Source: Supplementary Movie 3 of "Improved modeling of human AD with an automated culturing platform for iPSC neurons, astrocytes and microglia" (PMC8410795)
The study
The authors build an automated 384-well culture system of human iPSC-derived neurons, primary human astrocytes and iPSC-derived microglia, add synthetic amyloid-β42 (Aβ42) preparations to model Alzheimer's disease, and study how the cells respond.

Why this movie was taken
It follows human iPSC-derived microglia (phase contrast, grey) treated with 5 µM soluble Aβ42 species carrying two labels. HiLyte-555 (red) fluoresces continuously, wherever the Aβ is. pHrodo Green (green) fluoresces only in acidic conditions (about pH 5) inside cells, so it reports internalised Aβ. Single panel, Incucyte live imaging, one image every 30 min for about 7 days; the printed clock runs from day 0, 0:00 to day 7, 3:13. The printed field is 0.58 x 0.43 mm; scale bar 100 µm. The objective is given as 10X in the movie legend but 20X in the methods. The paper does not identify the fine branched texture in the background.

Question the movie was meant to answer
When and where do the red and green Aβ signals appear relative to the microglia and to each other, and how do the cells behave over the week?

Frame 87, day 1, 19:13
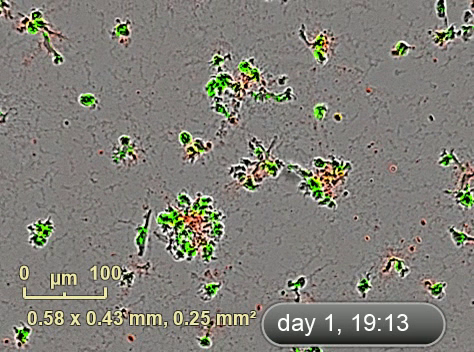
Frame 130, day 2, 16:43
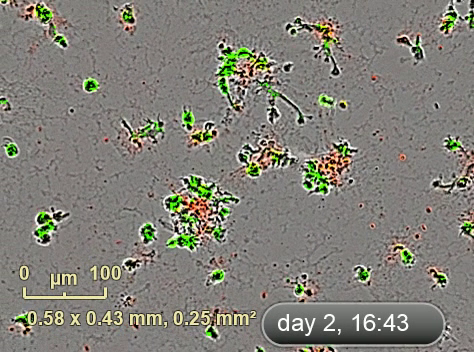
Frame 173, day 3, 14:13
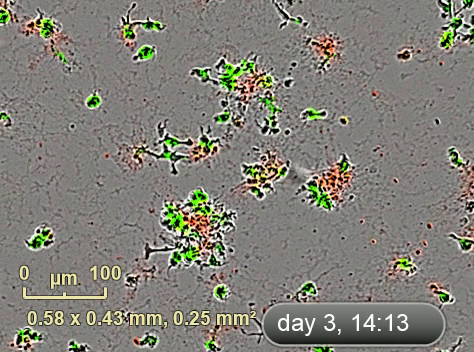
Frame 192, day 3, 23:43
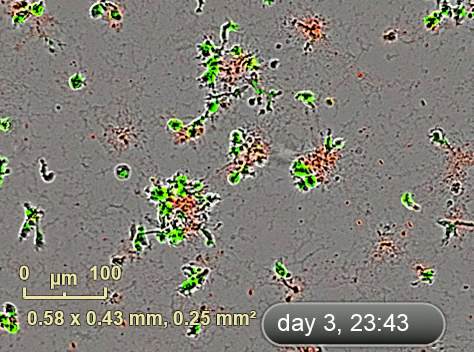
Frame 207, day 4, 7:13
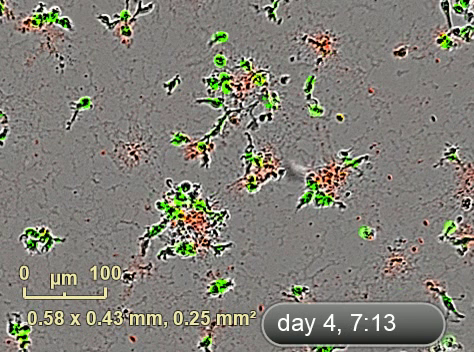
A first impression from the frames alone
An early microglial process seems to leave an Aβ-labelled track that a cell bridge follows five days later. Seen: on day 1 (0:13 to 10:13) the middle cluster extends a process toward the largest rosette and briefly touches it. After it withdraws, a straight HiLyte streak lies along that direction. The streak stays at that edge of the deposit and is seen again in bare views from day 2 to day 6, 11:43. The lasting bridge of day 6, 16:43 to day 7, 3:13 then forms along it. The notes describe repeated probing but not this pre-existing oriented streak. Inference: retraction fibres or adhesion remnants may have bound Aβ, so that the substrate stores an earlier route. Alternatively, fibrillar Aβ grew along tension lines, or both bridges simply follow the shortest path.

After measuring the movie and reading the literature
Amyloid streak where a microglial arm had probed
In one week-long movie of human microglia, a fluorescent amyloid streak built up where a cell cluster's arm had repeatedly probed on the first two days and then stayed, but the cell bridge formed five days later began beside that streak rather than along it.

Two tests went against the finding. Overlaying bridge and streak, which the route-memory idea needs, shows them mostly apart. And the link between probing and later red did not repeat in Movie 1 under the same test (6 of 7 probed vs 47 of 79 unprobed sectors, p=0.29). Cause was not testable: no membrane dye, erasure or printed track exists here.

What is seen. After alignment to the fixed background (residual <=1 px), the middle cluster probes toward the largest rosette from frame 34, earlier than stated, repeatedly until frame 71. Before that the corridor holds no red and no oriented phase line. Cell-free redness in that sector is 4.0, then 6.5 during the first probes (near noise), 8-10 by frames 48-75, and 14.5 from day 2 on; 15 of 18 sectors end at 3-4. Thin dark lines appear in the same place. The process points at 147-154°, the streak at 148°, the direct line at 142°. So the streak does not predate the process.

The late thin process of frames 317-329 runs about 15 µm to the other side of the direct line. Only a second strand in the last 11 frames partly covers the streak. Across seven deposits, late cells occupy red sectors no more than others: 2 of 10 vs 24 of 115.

How general? Around seven deposits, 5 of 13 probed sectors gained red against 5 of 112 unprobed (rotation p=0.001). But the five lie around three deposits, eight probed sectors gained none, and cut-offs were set after seeing the data. Raising the occupancy cut-off to 15% loses significance. One elongated cell in Movie 1 leaves red on its axis (1.5 to 31, flanks at most 3.8), a hand-picked case of a barely moving, possibly dying cell. Occupancy also correlates weakly with red in macrophages, so specificity to microglia is not shown.

Inference: residence of a process conditions the substrate or leaves Aβ-rich material that then grows. Ordinary fibril outgrowth, like the corona in Fig. 6d, remains a serious rival. Without cells, Aβ forms only scattered precipitates (Fig. 4a).

The paper describes process motility and uptake before plaques, and Fig. 6c shows this same field, but in the parts examined the streak is not mentioned. The nearest opened work is PMC5327471, phagocyte-made fibril bundles at the plasma membrane; cell footprints are known from PMC8257581 and PMC9091308. What remains new is the order and direction of deposition in one field.

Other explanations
A. Fibril outgrowth from the plaque, independent of processes (28%). For: spokes round other deposits, 5 of 10 red sectors little or not probed; radiating Aβ corona in Fig. 6d; amyloid stars and bundles made by cultured phagocytes; Movie 1 sector test null. Against: in the middle deposit red is concentrated in one probed sector.

B. Traction pulling substrate into lines (5%). Against: texture away from the streak moves <=1 px. Not tested inside the corridor (correlation only 0.24 at the nearest patch).

C. Registration, colour bleed or compression artefact (4%). Against: fixed in substrate coordinates for >200 frames, in both phase and red. The weak first rise at frames 34-47 could be halo or bleed.

D. Stored route guides the late bridge (8%). For: partial overlap in frames 331-341; around the middle deposit early and late cell directions correlate (rho 0.61, p=0.042, the floor; 3 of 14 tests at the floor), which also fits fixed neighbours attracting cells; red vs late is at the floor in 1 of 14 tests (big rosette, 38-52 px). Against: 15 µm offset at first contact; red sectors are not reused more (2 of 10 vs 24 of 115); red vs late rho 0.07 in Movie 3 and -0.17 in Movie 1.

E. Shortest path. Likely for the bridge (late bearings 5-9° from direct). It could also explain why the early process pointed there (direct line only 6° from the streak), but not the deposit.

F. Movie 1 footprint from a dying or dead cell: not excluded; the cell barely moves for over two days and then goes.

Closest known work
Nearest opened: PMC5327471 (passages). Monocytes and other cells given Aβ make deposits with fibril bundles and 'amyloid stars', bundles entering tubular plasma-membrane invaginations. Same: phagocyte-made oriented amyloid at the cell surface. Differs: fixed electron microscopy, no time order, no process path.

PMC8410795 (source, opened): microglial uptake then extracellular plaque; process motility. Differs: no oriented track.

PMC8257581 (opened, passages): MDCK cells leave fibronectin/laminin footprints that steer later paths. Differs: no Aβ; guidance is shown there, not here.

PMC9091308 (opened, passages): breast cancer cells leave hyaluronan/vesicle trails that followers use. Differs: cell type, no amyloid.

PMC11473597, PMC9786993 (migrasome reviews, not opened, openings only): vesicles on retraction fibres.

Left as new: only the time order and direction, i.e. Aβ accumulating after and along a microglial probe, in one field. Searches for Aβ on retraction fibres or microglial tracks found no match.

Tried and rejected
- First whole-frame registration locked onto the overlay and cells; a ±40 px search mis-locked most of frames 1-44; replaced in a check.
- An automatic contact detector missed contacts visible by eye; discarded as failing its positive control.
- Late dark-ridge centroids are contaminated by the streak's own lines; replaced by cell signal after subtracting the streak. Single-frame angles were too noisy to use.
- First polar test was biased by green cells; redone on cell-free pixels.
- Field-wide occupancy vs red: Movie 3 rho 0.073 (null 97.5% 0.074), not significant; Movie 1 rho 0.164 (above 200 nulls), but its far band reverses (4.33 for >15% covered at 20-40 px, 1.4 vs 3.24 beyond 40 px) and almost no never-visited pixels exist there. Movie 2 macrophages also give rho 0.108 (null 97.5% 0.072), so the relation is not specific to microglia; its absolute values are negative because early background is pink.
- Sector test in Movie 1: not significant. A higher red cut-off (1 of 7 vs 6 of 79, p=0.46) was also null.
- Correction to my first version: corridor occupancy in frames 76-312 is 28, not 32, of 237.

